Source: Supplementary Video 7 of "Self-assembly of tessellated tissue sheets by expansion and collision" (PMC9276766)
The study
The authors grow single-layer epithelial tissues in silicone stencils on collagen-coated dishes, remove the stencils so that the tissues can spread, and film what happens when neighbouring tissues meet. They compare tissues of different shape, size, cell density and cell type.

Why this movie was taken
It tests the role of myosin-II activity in pairs of genetically identical MDCK (dog kidney epithelial) tissues that start at different cell densities. Top panel: control pair. Bottom panel: pair treated with blebbistatin, a myosin-II inhibitor, added 2 h after stencil removal. In both, the high-density tissue is on the left (green) and the low-density tissue on the right (magenta); initial mismatches are similar. Each tissue was labelled with a different membrane dye; the colours are the segmented dye signals laid over phase contrast, so they show tissue identity and their brightness is not a measurement. 4× objective, one frame every 20 min, clock 0 to 2740 min. Scale bar 250 µm.

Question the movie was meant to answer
How do the two tissues and the border between them behave over time, and does blebbistatin make any difference?

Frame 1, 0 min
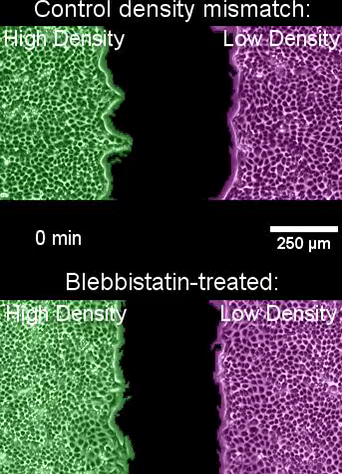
Each pair consists of two MDCK monolayers, sheets of kidney epithelial cells joined by cadherin junctions and gripping collagen through integrins. Given a free edge, such cells extend lamellipodia by Rac-driven actin polymerisation and drag their followers along, while myosin-II tensions the junctions, the cortex and the supracellular cables along the margin. In other work, cells meeting head-on stop advancing, and in other untreated pairs from this study a denser sheet pushes a sparser one back. Because the paired tissues are genetically identical, the movie asks whether density alone can move their border, and whether that needs myosin-II contractility.

The tissues have not yet met: about 400 µm of bare collagen separates the control pair and about 330 µm the treated pair, so contact times will not compare directly. The visible difference in packing is small, about 5% in the control and 10 to 15% in the treated pair away from the margins, so much of the mismatch may lie in tissue outside the view. The edges are already migrating. The control dense sheet sends out two multicellular fingers, with smooth concave margins between them that probably carry actomyosin cables. The treated edges have small spiky protrusions, as weakened cables would allow, although ordinary variation could explain this. Other pairs in this study start with nearly straight margins and need about an hour or more to roughen this much, so clock 0 probably falls well after stencil removal, perhaps near drug addition.

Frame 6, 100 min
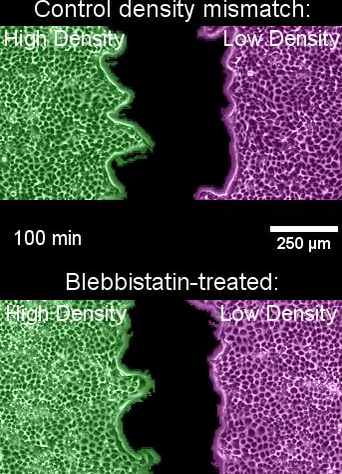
Both dense sheets are now advancing mainly through multicellular fingers, while most of each sparse margin barely moves. In the control, the larger dense finger gains about 80 µm and broadens at its base as followers fill in behind the tip, whereas the neighbouring concave margins advance little. Leader cells probably pull through Rac-driven lamellipodia, and tension along the flanks restrains cells on either side. The sparse sheets' clearest advances are local protrusions, one at each end of the control's visible margin and one at the top of the treated margin.

Blebbistatin has not prevented fingering: the treated dense sheet grows two fingers by about 90 µm each, the middle one blunt, with a broad lamella at its tip. A smooth arc now spans between them, so the earlier raggedness is weak evidence for lost cables; residual myosin-II or passive junctional and cortical tension could shape this arc. Neither pair has met, so density-driven displacement is still untested.

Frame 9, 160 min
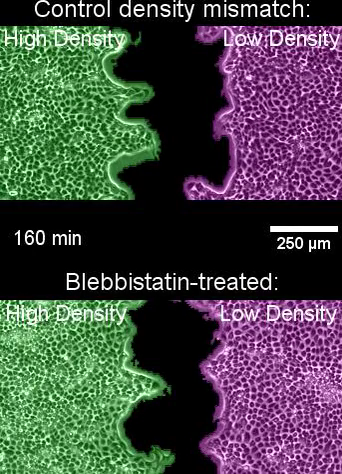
Followers are reinforcing the leading fingers in both pairs, and leadership is being redistributed along the margins. In the control dense sheet, the smaller finger gains about 70 µm and its cells stretch along its axis, consistent with leaders pulling through cadherin junctions. The larger finger adds only about 20 µm as its pointed tip becomes a broad front, probably because more cells now share the lead. The featureless strips along its lower flank and the upper concave margin could be thin lamella or mask overshoot.

The treated dense fingers gain 50 to 60 µm, and the middle one narrows to a point. Behind them, more of the sheet is being recruited: cells in the treated dense sheet as a whole now drift toward the gap at about 20 µm/h, up from about 6 µm/h in the first hour, and faster than the 7 to 9 µm/h of the control dense sheet. Motion is strongest near the margin and spreads back from it, as expected when each moving row frees or pulls the next. The rise is gradual, so it does not mark a clear moment of drug action, but it shows that treated cells are not immobilised at this stage. The sparse sheets also develop local leaders, two on the treated margin and one midway along the control margin, while intervening segments barely advance. Neither pair has met.

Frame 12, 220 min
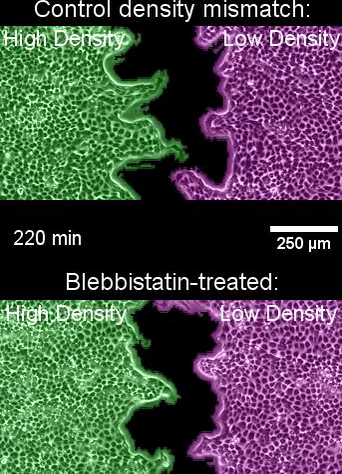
Local leaders are closing the gap in both pairs while the margins between them advance little. In the control dense sheet, the larger finger regains speed: a narrow protrusion of one or a few cells grows from one corner of its broad front and carries the tip about 100 µm, so one leader has probably won out over its neighbours there. The smaller finger gains about 50 µm, curving away from its sister. Two sparse leaders also gain about 50 µm each, and cells behind the middle one stretch along its axis, as expected if leaders pull through junctions. Opposing fingers now lie within about 40 µm.

The treated middle finger slows to about 30 µm and the lower one stalls, although treated sparse leaders still advance 20 to 50 µm. This is not a general arrest: cells across the treated dense sheet still drift toward the gap at 16 to 22 µm/h, about twice the control speed, so the stalling is confined to the finger tips. Blebbistatin may be responsible, but the control finger also slowed and recovered. At the top of view, the treated tissues nearly touch.

The strip along the control flank vanished within 20 minutes without the underlying edge moving, so it was probably mask overshoot.

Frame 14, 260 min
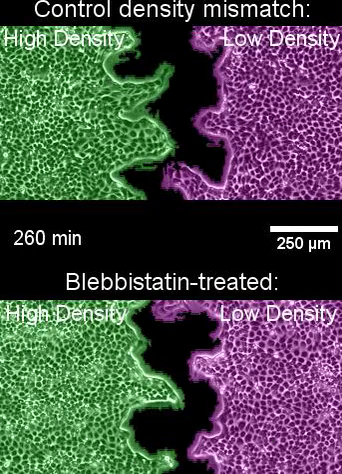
The first encounter in the control pair is probably beginning. By 240 min, the narrow protrusion on the larger dense finger has stretched thin at its base and just reaches the sparse finger below it. By 260 min it is missing from the overlay, leaving the finger's blunter tip about 40 µm further on than the body behind the protrusion had been. The sparse tip frays into broken streaks at the same place and time, so the likeliest reading is that thin cells have dropped out of the mask. Contact inhibition, in which touching cells collapse their lamellipodia, recoil or detachment could look the same. The sparse finger keeps going, extending about 30 µm, so any inhibition was local. Cells near the control dense margin are spread out, at roughly three-quarters of the bulk density, as expected if crowding relaxes there.

Treated fingers still advance, but by only about 5 to 25 µm, against roughly 20 to 40 µm for the control finger bodies. Since 160 min the treated gap has narrowed at about 0.7 µm/min and the control gap at about 1.1 µm/min. That fits reduced contractility, but untreated pairs elsewhere in this study close gaps of this width at about 0.6 to 0.95 µm/min, so the treated rate is not clearly abnormal. No lasting border exists yet.

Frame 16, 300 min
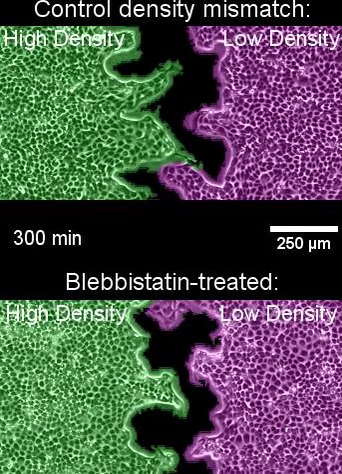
The control pair now has a contact that lasts from 280 to 300 min. The larger dense finger meets the sparse finger's tip, and the two slide past each other side by side, with a thin dense process running along the sparse finger's upper flank. Part of that process appears about 100 µm beyond the previous outline within 20 minutes, too fast for normal MDCK crawling, so the narrow leader was probably there already and too thin for the mask to catch.

The sparse finger's frayed lamella becomes a smooth, rounded margin and its advance falls to about 15 µm, while the free middle sparse finger gains about 35 µm behind a broad lamella. That contrast fits local contact inhibition, and the contact is too new to reveal displacement.

Treated fingers advance only about 5 to 20 µm. The middle one flares at its tip, perhaps because leaders are pulling apart in different directions under weaker cortical restraint.

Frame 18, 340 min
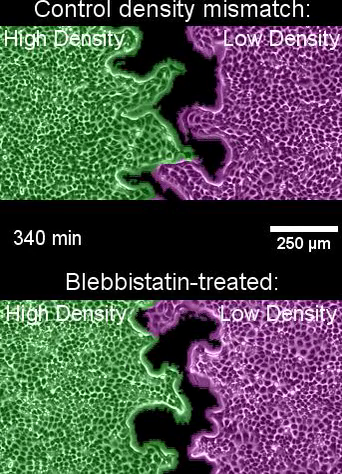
The first control contact is becoming a stable border, while the cells beside it keep moving. The larger dense finger's thin process comes off the sparse finger's flank and shortens by about 25 µm, while the finger body thickens behind it. Its leader has probably pulled back after contact, although a poorly masked thin process makes this uncertain. The sparse finger slides along the dense finger's underside, lengthening a nearly straight shared edge. That is sliding past, not evidence that the dense sheet is pushing it back. Its tip gains about 15 µm against just over 20 µm for the free middle sparse finger, so any contact inhibition is modest and does not stop it.

In the treated pair, the uppermost sparse lobe extends down until it touches the dense margin, enclosing a small pocket of bare collagen. The middle dense finger hooks downward and gains about 10 µm, while the other fingers barely move. Reduced contractility remains one possible cause, but displacement is still untested in both pairs.

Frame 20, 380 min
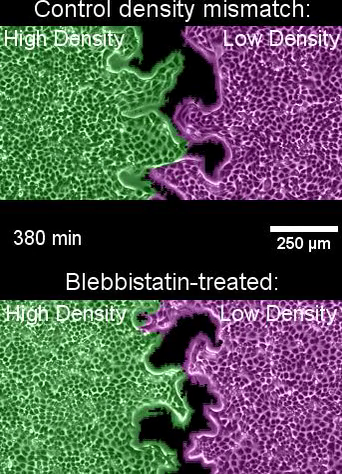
The gap is closing mainly through new contacts, which the sparse tissues do much to create. In the control, the middle sparse finger spreads about 15 µm forward and swings down along its flank until it meets the dense finger's tip, enclosing bare collagen between the two sparse fingers. The dense tip blunts and draws back about 35 µm while its body stays full, so probably only the leader's thin protrusion withdraws, not the sheet. The lower sparse finger slides about 15 µm further along the straight shared edge. The smaller dense finger turns its tip away from the opposing tissue, perhaps as a different leader takes over.

The dense concave pockets appear filled only because the mask overshoots: their phase-bright margins remain.

In the treated pair, the uppermost sparse lobe crawls about 15 µm further into dense territory, and the middle lobe now appears to touch the dense middle finger. Protrusion and contact therefore persist in blebbistatin; neither pair yet shows displacement.

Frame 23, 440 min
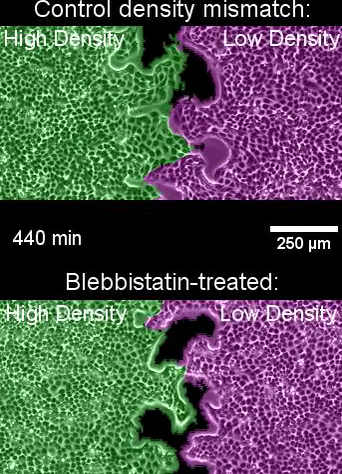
Contacts in the control pair are now zipping into a continuous seam. The larger dense finger's upper flank spreads up to about 60 µm until it abuts the middle sparse finger, which itself gains less than 10 µm. The dense tip, which had withdrawn, recovers about 20 µm between two sparse fingers while the lower one slides roughly 10 µm the other way. Such interdigitation shows both tissues still migrating, not one displacing the other.

The smaller dense finger broadens sideways by about 50 µm and its tip nearly reaches the sparse tissue, as expected if followers become new leaders along a free flank. Bare pockets are being trapped; the dense one beside the lower sparse finger shrinks as its margin advances about 25 µm. The sparse pocket only looks filled because of the mask.

Treated cells keep closing the gap more slowly: the middle dense finger gains about 15 µm and holds its sparse contact, while the lower fingers nearly meet. Their sheets are slowing too. Dense cells that drifted at over 20 µm/h around 160 min now average about 8 µm/h, while the control dense sheet has risen to about 13 µm/h. Blebbistatin remains a possible cause.

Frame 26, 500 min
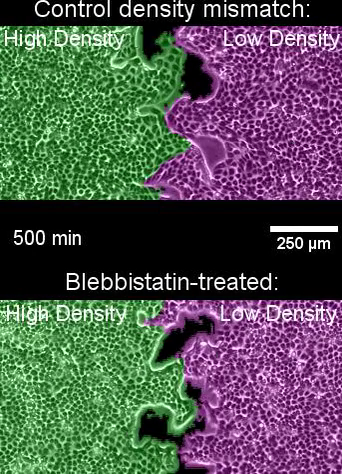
The control pair is shifting from reaching across the gap to sealing what remains. The larger dense finger's tip and the lower sparse finger stay in place, while the middle sparse finger still gains about 15 µm and swaps its broad lamella for compact, polygonal cells at a smooth border. That supports contact inhibition of protrusion there. The smaller dense finger also touches the sparse sheet by 480 min, enclosing another pocket. Two clefts in the dense margin close by about 35 µm, probably by crawling, with cables possibly helping. The masked sparse pocket narrows by about 25 µm.

In blebbistatin, tissues still join: the middle dense finger appears to make a second sparse contact and the lower fingers now seem to touch. The upper pocket narrows, largely from the sparse side, but the large dense cleft's rear margin barely moves. Weakened contractility could explain that, though cleft size and shape differ. Neither border shows clear displacement.

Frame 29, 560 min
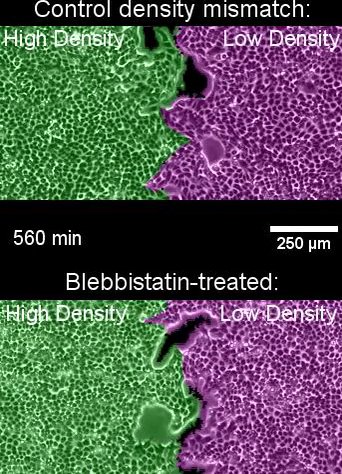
Both pairs are now mostly filling the collagen trapped behind their first contacts, while the borders already formed stay nearly still. In the control, the uppermost cleft in the dense margin loses about 60 µm from below. The sparse pocket narrows from about 135 to 80 µm and changes from a triangle to a smooth, rounded outline. Rounding suggests a contractile actomyosin cable around the hole, although crawling probably contributes, and no myosin signal confirms it. The interlocked tips shift by only about 10 to 15 µm, so displacement is still not evident.

In blebbistatin, closure is uneven. The middle dense finger's upper flank spreads about 50 µm, turning the upper pocket into a slit, so treated cells can still fill space quickly. The large dense cleft's rear margin stays put and its lower margin gains only about 20 µm; its sudden filling is the mask closing as its mouth narrows. Weak cable contraction could explain that slow closure. The middle finger's second sparse contact now looks less certain.

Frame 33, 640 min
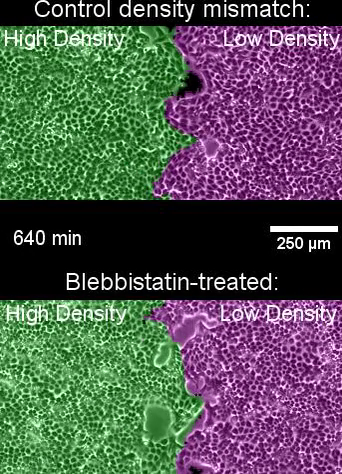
The control border now gives its first hint of displacement toward the sparse tissue. The lower sparse tip retreats about 25 µm and blunts, while the dense tip between the two sparse fingers gains 20 to 25 µm; the middle sparse tip yields only about 10 to 15 µm. Crowded cells relaxing against sparser neighbours could drive this, but so could tension straightening an interlocked seam. Meanwhile, the remaining gap zips shut from above, and the rounded sparse pocket shrinks from about 80 to 60 µm.

In blebbistatin, tissues still seal: the dense and sparse flanks meet across the upper slit, splitting it into one dense-lined and one sparse-lined pocket. Both retain bright margins, so neither has closed, despite being masked. The large dense cleft narrows by about 35 µm, mostly because its rear margin finally advances, so that margin was slow rather than immobile. The treated interlocked tips shift by 10 µm or less, but their later, less complete contact prevents attributing this to myosin-II inhibition.

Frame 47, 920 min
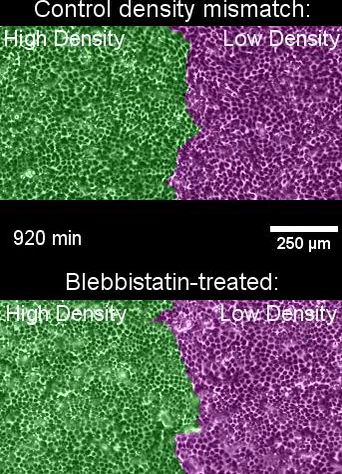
The control border is now moving steadily toward the sparse tissue as well as straightening. The last sparse-lined pocket seals by 780 min, after which the sheets share a continuous front. The middle and lower sparse tips retreat about 75 and 50 µm, while the dense tip between them holds or gains up to 20 µm. Tension straightening the seam should have pulled that tip back, so it cannot explain the shift alone; the dense sheet is pushing or crawling forward, with cells flowing toward the border at about 14 µm/h near it and 4 to 9 µm/h deeper in. Sparse cells near the border pack about 30% more densely than before, consistent with compression, although division and recovery from spreading could contribute. Packing is now similar on both sides, so any density pressure must act from tissue beyond the view.

In blebbistatin, the upper pockets close and the large dense cleft, stalled at first, shrinks from over 100 µm to a remnant, probably by crawling with weak contractile help. Its border shows no uniform shift: the uppermost sparse point retreats about 30 µm, the dense tip stays put or slips back slightly, and a sparse corner enters dense territory below it. Both treated sheets still flow toward each other, which explains the pockets filling without net displacement. Reduced myosin-II activity may limit displacement, but later sealing still confounds this comparison.

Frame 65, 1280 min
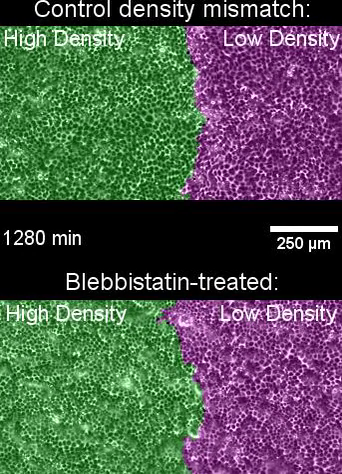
The control border keeps displacing the sparse tissue, but now also flattens. The dense tip gains about 20 µm by 1160 min and then holds, while the sparse cells above it yield 35 to 45 µm and those below it 65 to 80 µm. Because no long stretch of border moves back, seam tension alone is not enough. Both sheets flow as wholes: dense cells approach the seam at about 9 µm/h near it and 4 to 5 µm/h deeper in, while sparse cells retreat at 6 to 8 µm/h throughout the view. The dense sheet is therefore stretching toward the border, yet cells become more crowded on both sides, to about 3,600 per mm², so division must outpace the stretching. The two sides are equally dense in view, so a pressure difference, if it drives this, comes from further back.

The blebbistatin border now moves the same way almost throughout, by about 10 to 35 µm, and the large dense cleft finally closes by about 1080 min. Displacement is therefore slowed, not abolished. Its cells move at only about 4 µm/h against 11 to 13 µm/h in the control, at densities within about 10%, so crowding alone explains this poorly; weaker myosin-driven traction and junction remodelling are likelier, though with one pair this is not proof. The treated seam stays stepped and scalloped, as weaker line tension would allow.

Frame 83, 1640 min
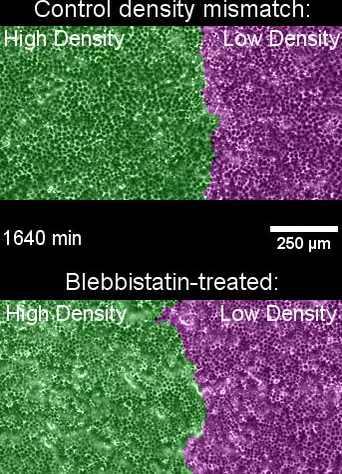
The control dense tissue is now pushing its whole border into the sparse sheet, not merely straightening it. The dense tip, which had stalled, advances about 50 µm, while the upper border moves about 30 to 55 µm and its lower end about 80 µm. Because a forward bulge advances too, seam tension cannot drive this shift. Dense cells flow forward at about 8 µm/h near the seam, and sparse cells retreat at about 8 µm/h beside it but only 4 µm/h further away, so the sparse sheet is being compressed against its own slower bulk. Packing rises on both sides to about 3,700 to 4,000 per mm², through division as well as compression. The two sides remain equally dense in view, so the push probably comes from collective crawling and from crowding further back.

The blebbistatin border barely moves: the dense bulge gains at most about 10 µm, and the stepped sparse corner below it and the sparse point above persist. Late sealing now explains this poorly, since contact has lasted many hours. The cells themselves have nearly stopped, at 2 to 3 µm/h against 9 to 11 µm/h in the control. Treated sheets are about 10% denser, but control cells at that density still move two to three times faster. Nor can a missing local mismatch explain it, because the control border advances without one. Weaker myosin-II activity, limiting coordinated traction and junction remodelling, is the best remaining explanation, with drug toxicity as an alternative.

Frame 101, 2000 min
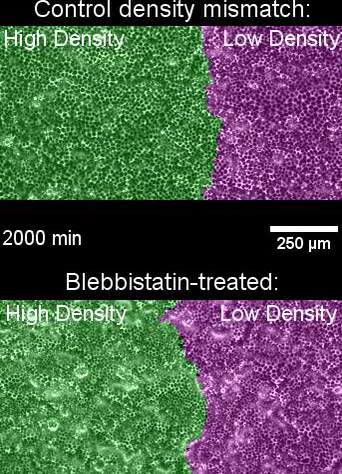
The control border is running out of drive. Over the same time span in which it last moved 30 to 80 µm, the upper stretch now gains only about 10 to 20 µm, the dense tip about 10 µm, and the lower end almost nothing. Both sheets slow together: cell motion falls from about 10 µm/h to about 5 µm/h, and to 3 or 4 µm/h by the end, as packing rises to about 4,200 to 4,700 per mm² on both sides. Neither sheet has relaxed to a lower density. In other MDCK work, division raises density and leads to jamming that slows migration (PMC5990758), so crowding by division is the simplest reason the border stops. A pressure difference from tissue outside the view could also have faded. A patch of larger sparse cells remains away from the seam, so the density is not fully even.

The blebbistatin border stays stalled: its bulge does not move, the sparse point and stepped corner yield only about 10 µm, and cells move at less than 2 µm/h. Preserving these irregularities fits weak line tension and junction remodelling, but an untreated 1.5-fold mismatch pair in this study keeps an equally uneven border, so the shape alone does not report myosin-II. Blurred, rounded patches in the treated dense sheet may be domes, blisters of pumped fluid common in mature MDCK sheets, so stalling need not mean poor health.

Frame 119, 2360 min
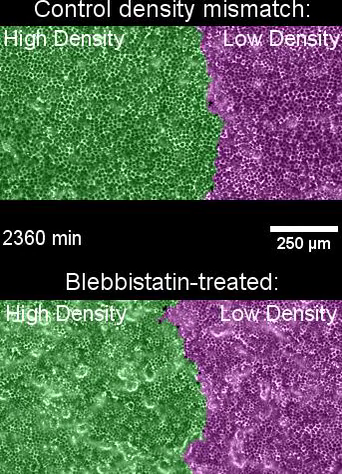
The control border has now nearly stopped, as expected once crowding has slowed the cells on both sides: they move at under 3 µm/h and pack at about 4,600 to 5,000 per mm². The dense tip gains less than 10 µm and the seam above it stays put. The clearest shift is near the lower end, where a small sparse notch yields roughly 15 to 30 µm and that stretch straightens, perhaps through seam tension. The patch of larger sparse cells now blends into its surroundings; since the border hardly moved while density kept rising, division probably evened it out rather than fresh compression.

The blebbistatin border stays stalled, keeping its bulge, sparse point and stepped corner. Curved, blister-like outlines, several cells wide, become sharper in both treated sheets and have no counterpart in the control. They could be domes, which would mean that the sheets have sealed tight junctions and pump fluid beneath themselves, although piled-up cells could look similar. Both borders are now still, but the control came to rest only after a long advance and the treated one long before, so the earlier control advance and its faster cells remain the informative difference.

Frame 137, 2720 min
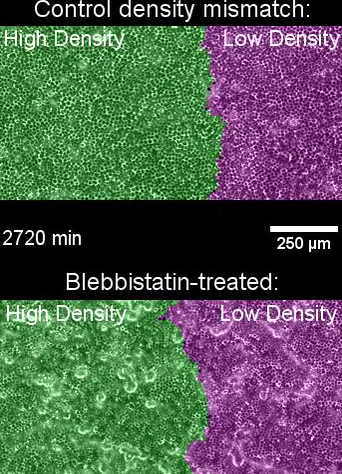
The control border has almost come to rest. The dense tip and the step above it hold their places, while the upper end and the lower half of the seam creep about 10 to 15 µm toward the sparse tissue. Cells on both sides are tightly packed, at about 5,000 to 5,500 per mm², and move at about 2 µm/h, as expected when crowding suppresses crawling. The border does not spring back, so the territory gained is kept.

The blebbistatin border also stays put: its sparse point and stepped corner persist, and the bulge gains at most about 10 µm. Several rings in the treated dense sheet hold position for six hours, while curved ridges sharpen in both sheets. Such fixed, winding outlines make domes less certain; folded or piled-up cells are equally plausible. In other MDCK work, blebbistatin makes the normally flat apical surface bulge, cell by cell (PMC13244296), so lost myosin-II tension could contribute, although these rings span several cells. Blurred patches in the control sheet come and go, more as domes would.

Overall, the control border moved far more than the treated one, and its cells kept moving for longer at the same density, consistent with myosin-II aiding displacement. Unequal contact timing and having one pair per condition still limit that conclusion.

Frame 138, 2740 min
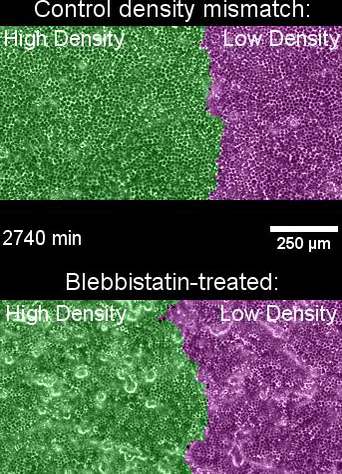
Neither tissue pair visibly changes over these last 20 minutes. The control border keeps its dense tip and the step above it, and the blebbistatin border keeps its sparse point, bulge and stepped corner, so both seams are at rest at this time scale. Inside the control dense sheet, cell outlines brighten and fade while the packing stays tight and no coherent flow is evident. That is what a crowded, nearly jammed epithelium would show, with cells probably jostling in place rather than migrating, although small focus changes could produce the same flicker.

The rings and ridges in the treated sheets also hold their positions, which leaves domes and folded or piled-up cells equally possible. The movie therefore ends with two sealed, stationary borders. The evidence for a role of myosin-II remains the control pair's earlier, larger advance and its cells' longer-lasting motion, with the caveats of unequal contact timing and a single pair per condition.

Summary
Two genetically identical MDCK monolayers first crawl into free space, then compete at a shared border. Leader cells probably pull linked followers through cadherin junctions, and fingers from both sheets lengthen and interdigitate. The treated dense sheet mobilises early, flowing at over 20 µm/h near 160 min, then slows steadily, while control flow builds and lasts. Lasting contact begins at about 280–300 min in the control and 340 min under blebbistatin. By 500 min the seams are interlocked around trapped collagen pockets. The last control pocket closes by 780 min and the large treated cleft by about 1080 min, probably by crawling with some contractile help.

The control dense sheet then displaces its sparse neighbour. Both retracting and forward-bulging stretches move its way until about 1640 min, slow by 2000 min, and nearly stop by 2360 min. Both sheets flow in that direction together. Packing in view is about equal on the two sides throughout and rises from about 3,000 to over 5,000 cells per mm², so crowding by division probably slows and ends the motion. The treated border moves modestly until about 1280 min, then stalls. Both borders are nearly still by 2740 min.

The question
The movie answers this partly. Dense tissue displaces sparse tissue, and blebbistatin is associated with much less displacement, though not with none. Between 920 and 2720 min the mean border moves about 115 µm in the control and about 37 µm in the treated pair. From 500 min, the control seam shifts roughly 125 µm at the dense tip and 150–250 µm at the sparse tips, against 30–55 µm for treated landmarks. In other movies of the study, untreated mismatched pairs move about 100–300 µm after sealing, and a matched pair drifts by only about 20 µm. Spreading and fingering occur in both pairs.

The treated cells themselves slow early: at 940–1300 min they move at about 4 µm/h, against 11–13 µm/h in the control and 10–20 µm/h in other untreated pairs. At equal density they are still two to three times slower, so crowding or a lost local mismatch explains the stall poorly. The cause is less certain. There is one treated pair, sealing times differ, toxicity is not excluded, and neither myosin-II activity nor force is measured. The density difference in view is small, so the mismatch driving displacement may lie outside it. The treated seam also stays more uneven, about 180–200 µm from end to end against about 75 µm in the control, but an untreated 1.5-fold pair keeps an equally uneven seam.

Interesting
1. Treated sheets first flow faster than control sheets, then lose motion far sooner. Weaker contractility may ease early spreading but undermine long-range coordination of traction, or the drug may act slowly. I am confident of the difference and unsure of the cause. Drug washout after sealing, with traction microscopy, would test it.

2. Rings and ridges accumulate in both treated sheets, clearest at 2740 min, with none in the control. They could be fluid-filled domes, or folds and piled-up cells caused by failed extrusion or crowding. In other MDCK work blebbistatin makes the apical surface bulge (PMC13244296), but at the scale of single cells. Confocal sections, and ouabain to block the ion transport that fills domes, would separate these.

3. The large treated cleft stalls until about 560 min, then closes by about 1080 min, although nearby flanks advance quickly. In other MDCK gaps, actomyosin cables concentrate at inward-curved edges and blebbistatin removes much of the speed advantage of those edges (PMC4510701), which fits. I am moderately sure, since cleft size differs. Standardised gaps with myosin reporters, with or without Rac inhibition, would test it.

